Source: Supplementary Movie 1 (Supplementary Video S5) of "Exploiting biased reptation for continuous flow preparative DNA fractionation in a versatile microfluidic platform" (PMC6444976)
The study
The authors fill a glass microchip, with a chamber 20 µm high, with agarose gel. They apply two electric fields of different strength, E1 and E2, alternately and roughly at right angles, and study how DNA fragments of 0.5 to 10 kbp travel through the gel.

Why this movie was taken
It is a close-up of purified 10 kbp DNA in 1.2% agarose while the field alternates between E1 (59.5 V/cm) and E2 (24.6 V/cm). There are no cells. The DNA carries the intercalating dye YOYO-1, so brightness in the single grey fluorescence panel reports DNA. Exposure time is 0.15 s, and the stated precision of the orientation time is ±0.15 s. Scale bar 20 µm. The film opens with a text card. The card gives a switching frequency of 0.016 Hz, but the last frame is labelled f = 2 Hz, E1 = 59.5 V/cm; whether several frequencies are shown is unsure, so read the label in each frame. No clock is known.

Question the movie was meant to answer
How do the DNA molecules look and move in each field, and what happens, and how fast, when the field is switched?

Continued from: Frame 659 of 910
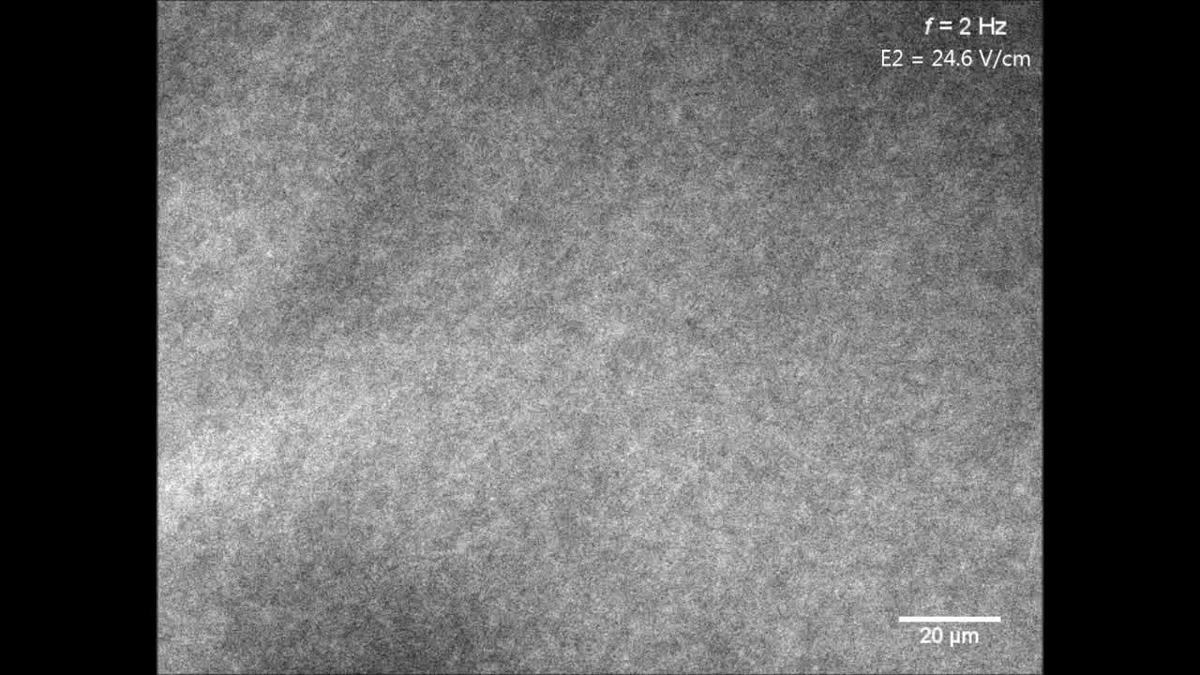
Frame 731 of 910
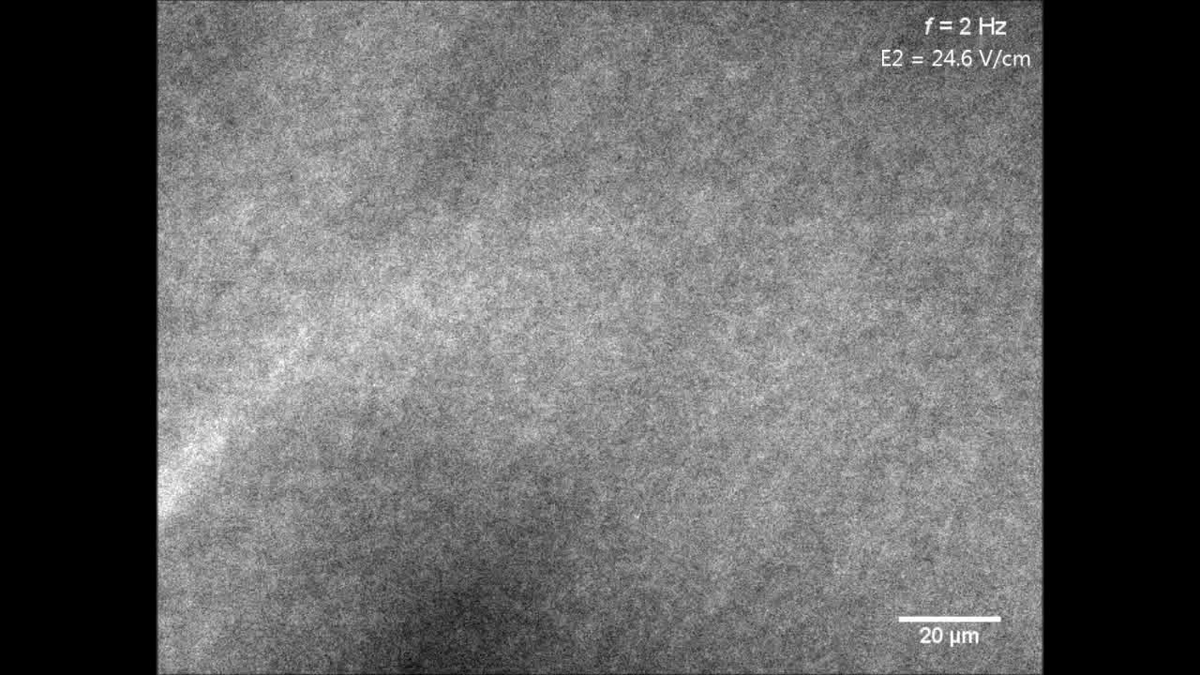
The DNA keeps drifting under E2 at an unchanged pace, and the poor zone following the ridge is now the strongest feature. The older wedge moves roughly 30 µm further toward the initially depleted corner, again about 0.4 µm per movie frame, and fades further. Behind it the second poor zone advances at a similar rate, widening and deepening as DNA leaves and is not replaced. The rich ridge between them arches inward while its outer end stays at the edge, becoming steeper and narrower there. That fits the pattern moving on as DNA enters along a line close to the drift direction, without chains being pinned.

This ridge weakens my suggestion that uneven snagging is blurring all the boundaries: its newly visible part is sharper than the wedge. Such a narrow strand probably reflects uneven supply upstream, with electrohydrodynamic clustering of DNA a more speculative cause. Single chains remain unresolved, and no switch back to E1 occurs.

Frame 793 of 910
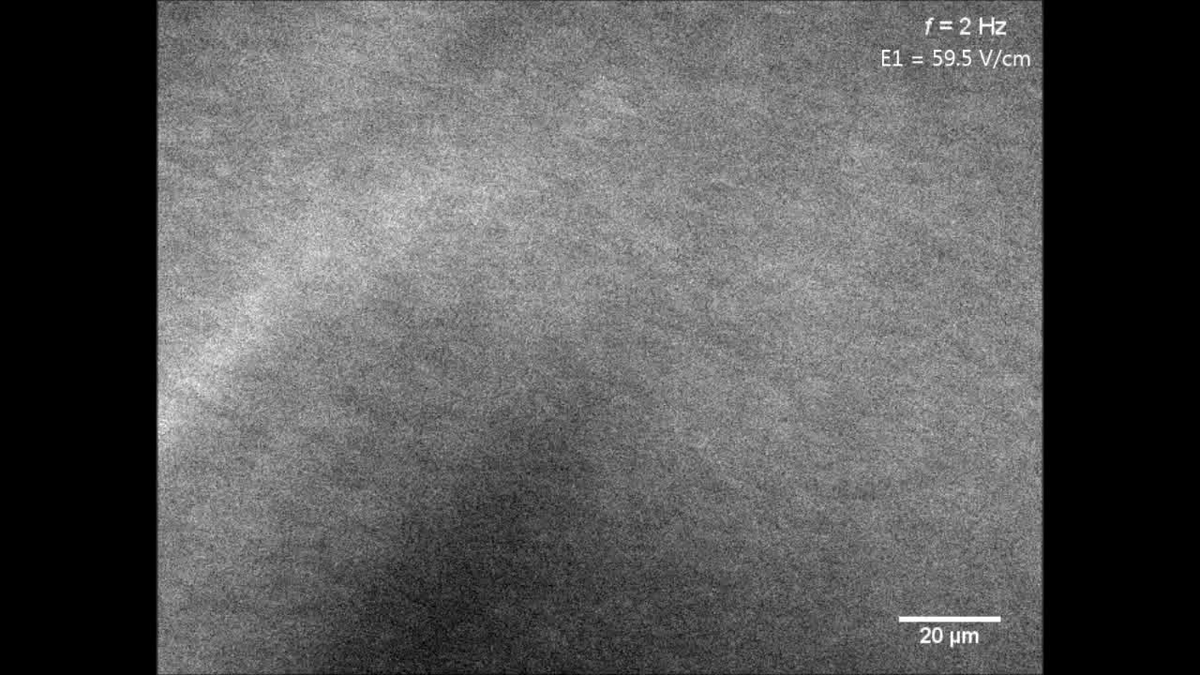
The DNA changes back to its E1 behaviour, so the response to the field is reversible. Until about frame 787 it drifts under E2 as before, with the poor zone advancing roughly 20 µm behind the ridge. The label already reads E1 at 787 while the YOYO-1 texture is still mottled, and by frame 789 shallow streaks like the first ones have returned. The drift is mixed for one two-frame step; by 789–791 it lies along the E1 axis within a few degrees and has about four-fifths of the E1 speed. Chains have therefore redirected much faster than after the switch to E2, as expected if the stronger field pulls them out of their old paths quickly, though faster motion during each exposure also draws out the streaks.

The ridge shifts sideways and crosses the edge about 10 µm farther along, consistent with roughly five frames of fast transport toward the ridge's side of the field. Its softer outline probably reflects smear rather than DNA dispersing.

E2 lasted about 400 movie frames. At 0.15 s per exposure that is about 60 s, or 30 s if each exposure is held for two movie frames, and either rules out 2 Hz. Single chains remain unresolved.

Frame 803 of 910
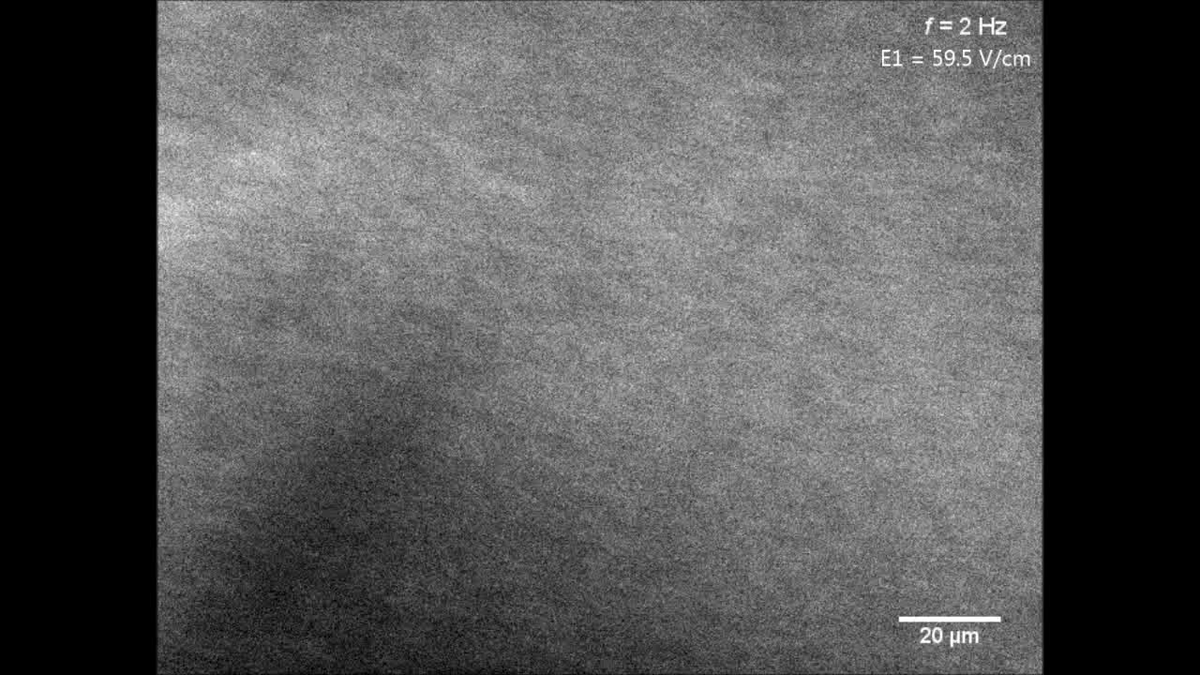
The DNA now runs at full speed under E1, and the poor zone and the ridge left by the E2 phase act as visible markers of it. Both are carried sideways together: the poor zone moves roughly 30 µm nearly along the shallow YOYO-1 streaks, while the ridge largely slides out of view. The fine streaks move with them at about 2.4 µm per movie frame, against 0.4 µm under E2, without a pause; one doubled step at 793–795, probably a skipped exposure, accounts for the larger total. The agreement between markers and streaks supports chains threading along the streaks, toward the edge where the ridge leaves.

If the frame interval is constant, a 2.4-fold stronger field gives roughly sixfold faster transport, so mobility itself rises about two and a half times. That is the dependence expected when a stronger field aligns and stretches chains threading through gel, although chain shape is still unresolved.

Smear in one exposure would be about 2.5 µm, or 5 µm if each exposure spans two movie frames, so it is comparable with one extended chain either way.

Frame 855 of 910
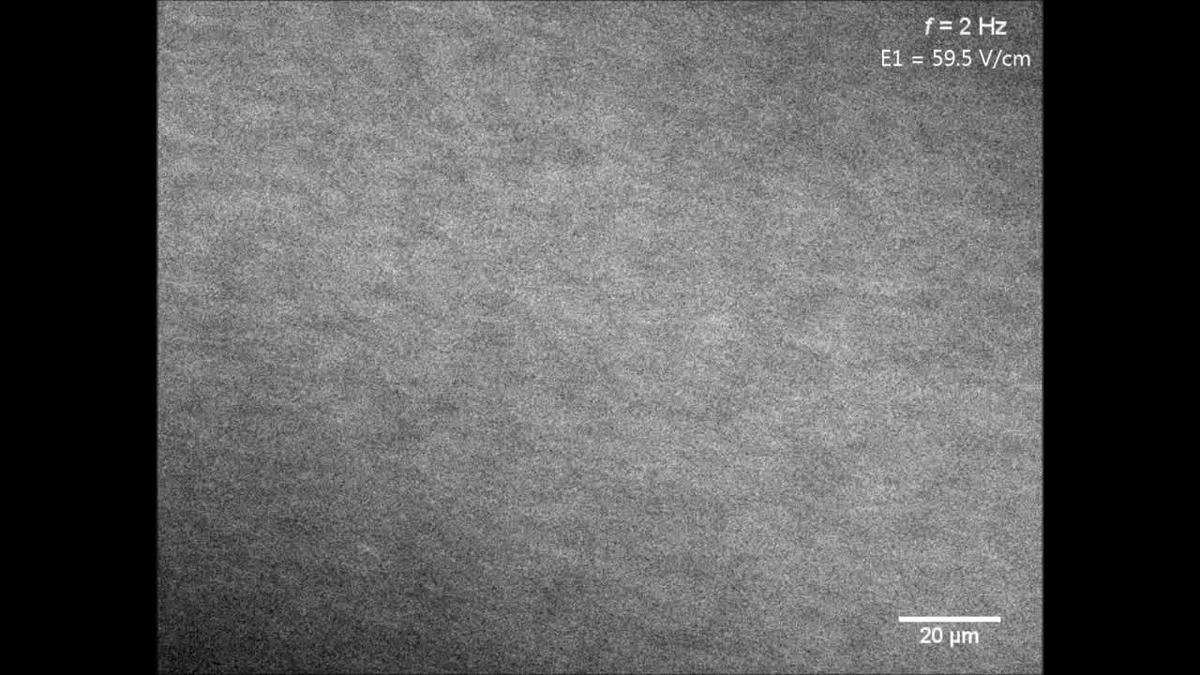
The E1 run has swept the DNA pattern left by E2 almost entirely out of view. The poor zone's dark core moves roughly another 20 µm along the streaks by frame 812 and reaches the exit edge by frame 820. The stream holds about 2.4 µm per movie frame throughout, with no sign that the chains are still speeding up.

The remaining dim corner then fills much more slowly. The DNA has not slowed, because the fine streaks keep their pace: chains cross most of the field within the interval, so the lingering gradient probably reflects sparser DNA arriving along those paths, although uneven illumination could contribute.

The opposite corner begins to dim late on, much as in the first E1 phase. The recurrence suggests that alternating fields shift the same upstream unevenness back and forth, though a single repeat is weak evidence.

The shallow YOYO-1 streaks persist and are carried along their own axis, as expected for continued threading along E1. Single chains remain unresolved, and no further switch occurs.

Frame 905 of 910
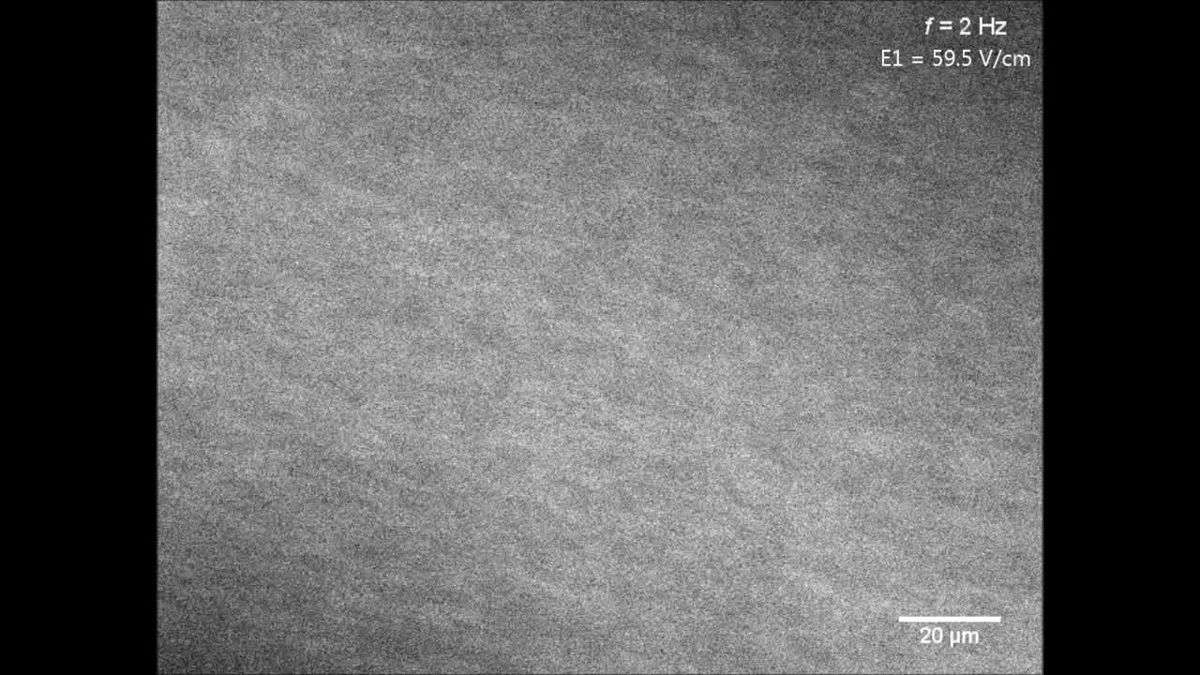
The DNA keeps streaming under E1 while the late part of the first E1 run repeats itself. The corner left poor in DNA fills gradually, at nearly the same rate as in the first run, and the opposite corner, on the entry side, loses YOYO-1 signal, leaving a rich band running obliquely between them. Paired gain and loss again favours transport over bleaching, and the likeness to the first cycle strengthens the idea that alternating fields shift the same uneven supply back and forth, though it is still only one repeat.

The band creeps sideways by perhaps 10–20 µm, whereas chains at about 2.5 µm per movie frame travel roughly 125 µm, more than two-thirds of the field's width. The two rates agree if chains thread almost along the band, whose edges are only slightly tilted to their path, so its slow shift is not a measure of their speed.

The shallow streaks persist, still moving along their own slant, and no switch occurs. Single chains remain unresolved.

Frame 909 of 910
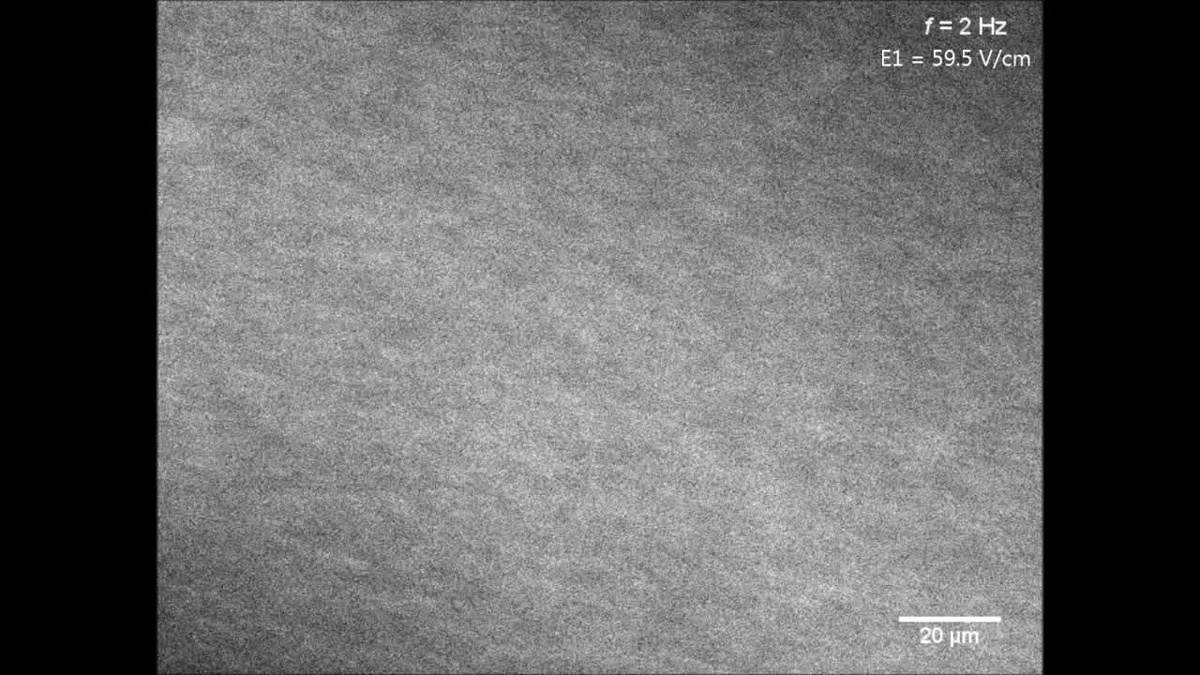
The DNA keeps running under E1 without visible change over these last four frames. The oblique rich band stays between the two poorer corners, and any further loss of YOYO-1 signal at the entry-side corner is no larger than the flicker between views. At about 2.5 µm per movie frame, chains would advance only some 10 µm, too little to shift so broad a band lying nearly along their path. The shallow streaks keep their slant and continue to move along it, as expected for continued threading.

The timing can be read in two ways. E2 spanned about 400 movie frames: 30 s if each 0.15 s exposure is held for two movie frames, which fits half of the card's 62 s cycle, or 60 s at one exposure per frame, which would make 0.016 Hz a count of single field periods. The first is probably right, because the few skips in the DNA's motion are close to two movie frames' worth of travel each.

The movie ends having shown reversible switching, a slower turn into E2 than into E1, and faster transport under E1, but not the shapes of single chains.

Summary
Negatively charged 10 kbp DNA is pulled through agarose whose pores, from other work, are smaller than its relaxed coil, so chains probably thread end-first. A stronger field should align and stretch them, raising mobility. YOYO-1 shows a crowded, uneven DNA population, not separate chains.

Under E1 (frame 91 to about 385), DNA forms shallow streaks that travel along their own axis at about 2.5 µm per movie frame, while rich and poor zones pass more slowly across them. The switch to E2 turns streaks into mottled grain between frames 387 and 389, and the drift swings round to a steeper oblique axis by about frame 401. DNA then moves steadily at about 0.4 µm per frame until 787. E1 streaks return by 789 and streaming continues to frame 909.

E2 lasted about 400 movie frames, which contradicts the 2 Hz label. This is 30 s if each 0.15 s exposure is held for two movie frames, matching half of a 0.016 Hz cycle, or 60 s at one exposure per frame. The first is likelier but not proven.

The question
The movie answers much of it. The population changes texture, direction and speed with the field, and the change reverses: streaks and fast transport under E1 (frames 281, 795–820, 909), grain and slow drift under E2 (401–785, for example 607). The two paths differ by about 110 degrees.

The turn can be timed for the population. Into E2, the drift needs about 10–14 movie frames (387–401) to come close to its new course, or roughly 0.8–1 s (1.5–2 s at one exposure per frame). Into E1, it is nearly complete within about 4 frames (787–791), or 0.3 s (0.6 s). These times include any delay in the voltage itself.

It does not show chain shapes. The streaks are nearly three times longer than wide and the E2 grain is almost round, but streaks may be aligned chains, motion smear or both, and grain could be slower threading chains or partly relaxed coils.

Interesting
First, a 2.4-fold stronger field moves the DNA roughly sixfold faster, so mobility may rise about two and a half times. That would fit field-induced alignment. Confidence is fairly good, because fine texture and broad markers agree, but the local field may differ from its nominal value. Tracking sparse labelled chains among unlabelled DNA, at several fields and with measured local voltage, would test it.

Second, the DNA turns more slowly into the weak field than into the strong one, and keeps some motion along the old axis while it turns (387–401). Chains may need time to pull out of their old paths, or the E1 voltage may decay slowly. Recording the voltage with the images, and repeating with short DNA that should turn at once, would separate these.

Third, DNA travels as rich and poor zones, including a narrow ridge that stays sharp while an older wedge fades (659–783), and late in both E1 runs the entry-side corner loses DNA (281, 905). Uneven supply shifted back and forth is likely; electrohydrodynamic clustering is speculative. Diluting the DNA, imaging the inlet and following many cycles over a wider field would show which.

